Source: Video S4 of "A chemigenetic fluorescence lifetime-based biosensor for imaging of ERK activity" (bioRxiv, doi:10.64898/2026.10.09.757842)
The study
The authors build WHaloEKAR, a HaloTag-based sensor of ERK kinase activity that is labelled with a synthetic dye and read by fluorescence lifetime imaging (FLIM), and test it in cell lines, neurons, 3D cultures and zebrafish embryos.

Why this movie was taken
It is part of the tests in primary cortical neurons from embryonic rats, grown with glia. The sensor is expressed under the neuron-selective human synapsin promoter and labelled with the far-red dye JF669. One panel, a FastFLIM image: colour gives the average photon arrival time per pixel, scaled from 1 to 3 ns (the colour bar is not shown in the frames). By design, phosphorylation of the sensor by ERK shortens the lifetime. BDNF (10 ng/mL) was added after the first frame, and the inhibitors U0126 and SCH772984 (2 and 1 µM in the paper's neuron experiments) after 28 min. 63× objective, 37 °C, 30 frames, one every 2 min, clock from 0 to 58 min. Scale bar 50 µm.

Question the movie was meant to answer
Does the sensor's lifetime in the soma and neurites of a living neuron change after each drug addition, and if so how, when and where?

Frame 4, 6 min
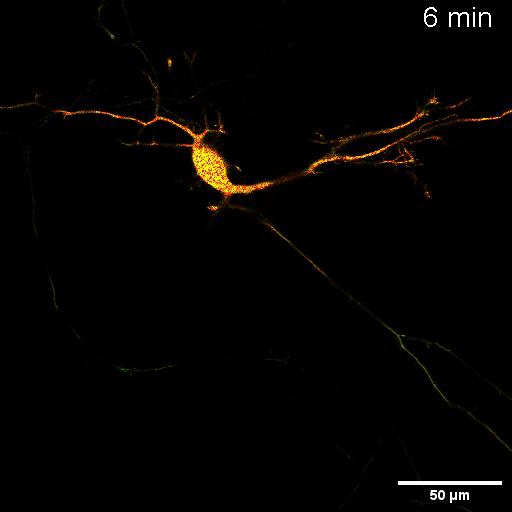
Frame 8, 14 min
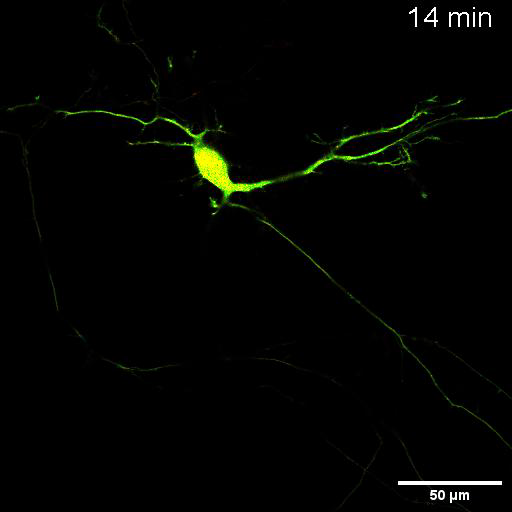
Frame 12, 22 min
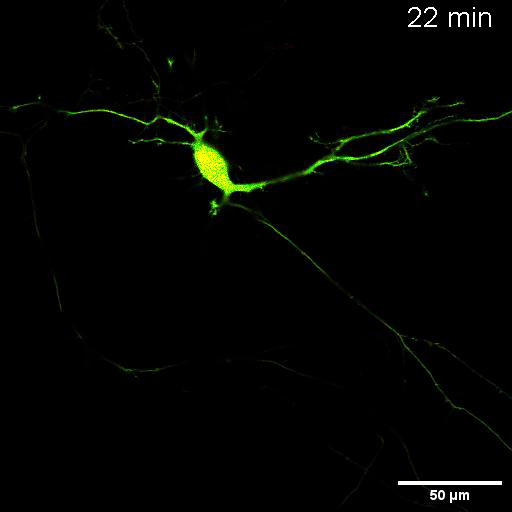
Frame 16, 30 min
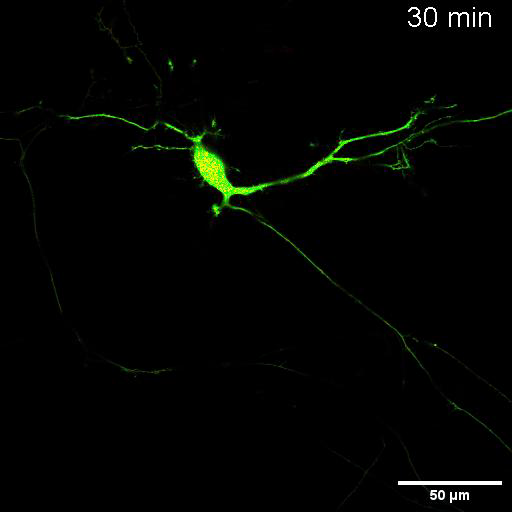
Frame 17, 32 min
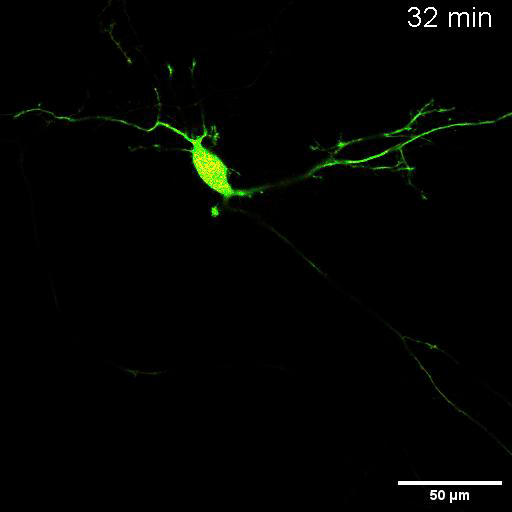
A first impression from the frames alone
A forked protrusion becomes a feathery cluster and then a lasting ring around a dark hole. Seen: at 4-10 min this site carries a thin forked side process. By 24-32 min it is a stubby, comb-like cluster, at 36-40 min it shows loops and an arch, and from 42 to 58 min a ring of roughly 5 µm (judged from the scale bar) encloses a dark centre. The ring survives several focus changes. The cluster is already present at 28-30 min, when focus was deep, so refocusing is probably not the whole story. Inference: filopodia may be fusing or wrapping around something unlabelled, such as a glial process or another neuron's fibre (glia do not express the sensor), or a ruffle or cup may be forming. A chance overlap of filopodia in projection is also possible.

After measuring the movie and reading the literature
Apparent ring beside a neuron depends on focus
In one cultured rat neuron a small protrusion near the cell body changed shape, and as the focus moved upward it outlined the open side of a gap that was already there, so it looks like a ring, but no closing ring was seen.

Two tests this claim needs could not be run: a z-stack to see whether the parts of the ring touch, and an untreated neuron movie to judge the drugs. Everything below is one site on one neuron.

The neuron carries a short side stalk near its upper pole, forked at the tip, already in the frame before BDNF. With the dendrite neck and the top of the soma it frames a small bay. The later dark "hole" is this bay with a fourth side added.

The fourth side is a feathery tuft, and its visibility depends on focus. The plane moves a great deal: the upright processes brighten from under 12 to over 100 while a low neurite fades from about 140 to 2. In the one deep frame after the tuft is first seen, 30 min, its lower part falls to 26, from 71 before and 101 after. The first reader's argument from deep focus therefore holds for a blob above the stalk and not for the ring's wall.

Did the tuft also grow? The evidence is mixed. Against six focus indices fitted to the first 13 frames, the blob at 30 min is brighter than predicted in five of six, and the wall at 26 min in six of six, though mostly outside the fitted focus range. But the wall at 30 min and at 42 min is just what focus predicts (0 of 6 each), the blob at 26-28 min is within the limits, and small box shifts make 8 and 28 min overlap. The fork's upright tip also moves sideways toward the blob's place. Some rearrangement of the protrusion by 26-30 min, before or around the inhibitors, is likely; thickening is plausible and not shown.

The bay is enclosed at 34 min and in nine of nine frames from 42 min, at 4-5 µm with no clear shrinkage. At 36-40 min a different opening, between the bases of two upright processes, is the larger. Nothing marks an object inside, and the outline is assembled from different parts of the neuron, which argues against a ruffle or cup.

The source paper discusses lifetime only for neurons. Fig. 4c shows tufts on two other neurons after treatment, with no clear ring. Filopodia that touch one another and growth-cone-like structures at neurite bases and on the soma are known. The likeliest reading is ordinary: a shifting tuft over an existing bay, shown as a ring by a rise in focus (about 0.6), with focus alone next (0.22).

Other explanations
(a) Focus alone, with the tuft there from the start: about 0.22. For: wall follows focus in frames 1-13 (r 0.53-0.80 by index), a haze lies at its place early, and wall in frame 16 and at 42 min is as predicted. Against: blob in frame 16 (5 of 6 indices) and wall at 26 min (6 of 6) exceed prediction.
(b) True loop by filopodial contact: about 0.12. For: enclosed in 9 of 9 frames from 42 min, steady size. Against: contact not visible in one plane; no closure event caught.
(c) Wrapping of an unlabelled object: about 0.05. For: unlabelled glia share the dish. Against: nothing in the images marks an object.
(d) Circular ruffle or macropinocytic cup: about 0.01. Against: its sides are stalk, dendrite, soma and comb-like tuft; it persists at least 16 min without shrinking to a vesicle.
A drug cause is untestable. The change at 26 min precedes the inhibitors (after 28 min).

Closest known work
Nearest, PMC3788765 (opened): time-lapse of young cultured rat hippocampal neurons; dendritic filopodia protrude and transiently contact each other. Same: motile dendritic filopodia. Differs: 3-7 days in vitro, no BDNF, no ring by a soma in the passages read. Left as new: at most one perisomatic ring-like view, contact unproven.
PMC2696597 (opened): BDNF, 100 ng/ml for 20 min, raises axonal filopodia through MAPK. Differs: axons, fixed cells, ten times the dose.
PMC3737352 (opened): growth-cone-like structures at neurite bases; local PIP3 induces them on soma in 2 of 6 neurons. Differs: optogenetic, younger cells.
PMC6097459 (opened): added beads induce cup-like protrusions on dendrites. Differs: no beads here.
PMC5741660 (abstract only, a check, not opened): actin waves at neurite bases.

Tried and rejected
An earlier version called growth beyond focus shown, from one index; five more indices and prediction intervals narrowed it. A claim that a lower-pole filopodium becomes a bulb was weakened: its area is 42-67 px at 4-18 min, 91-99 at 22-24 min and back to 44-70 at 42-58 min, it is merged with the soma in 4 frames, and elongation rises again (0.63 at 18 min, 0.82-0.94 at 50-58 min), so only a transient rounding and enlargement is seen. Fixed-threshold hole size was rejected as it follows wall brightness; saddle size is steady. Faint early enclosure was rejected as near noise; the same test finds the visible ring. Crop correlation of frame 16 (0.62-0.87) was uninformative. A right-hand neurite focus proxy missed its target. No identical consecutive frames were found.

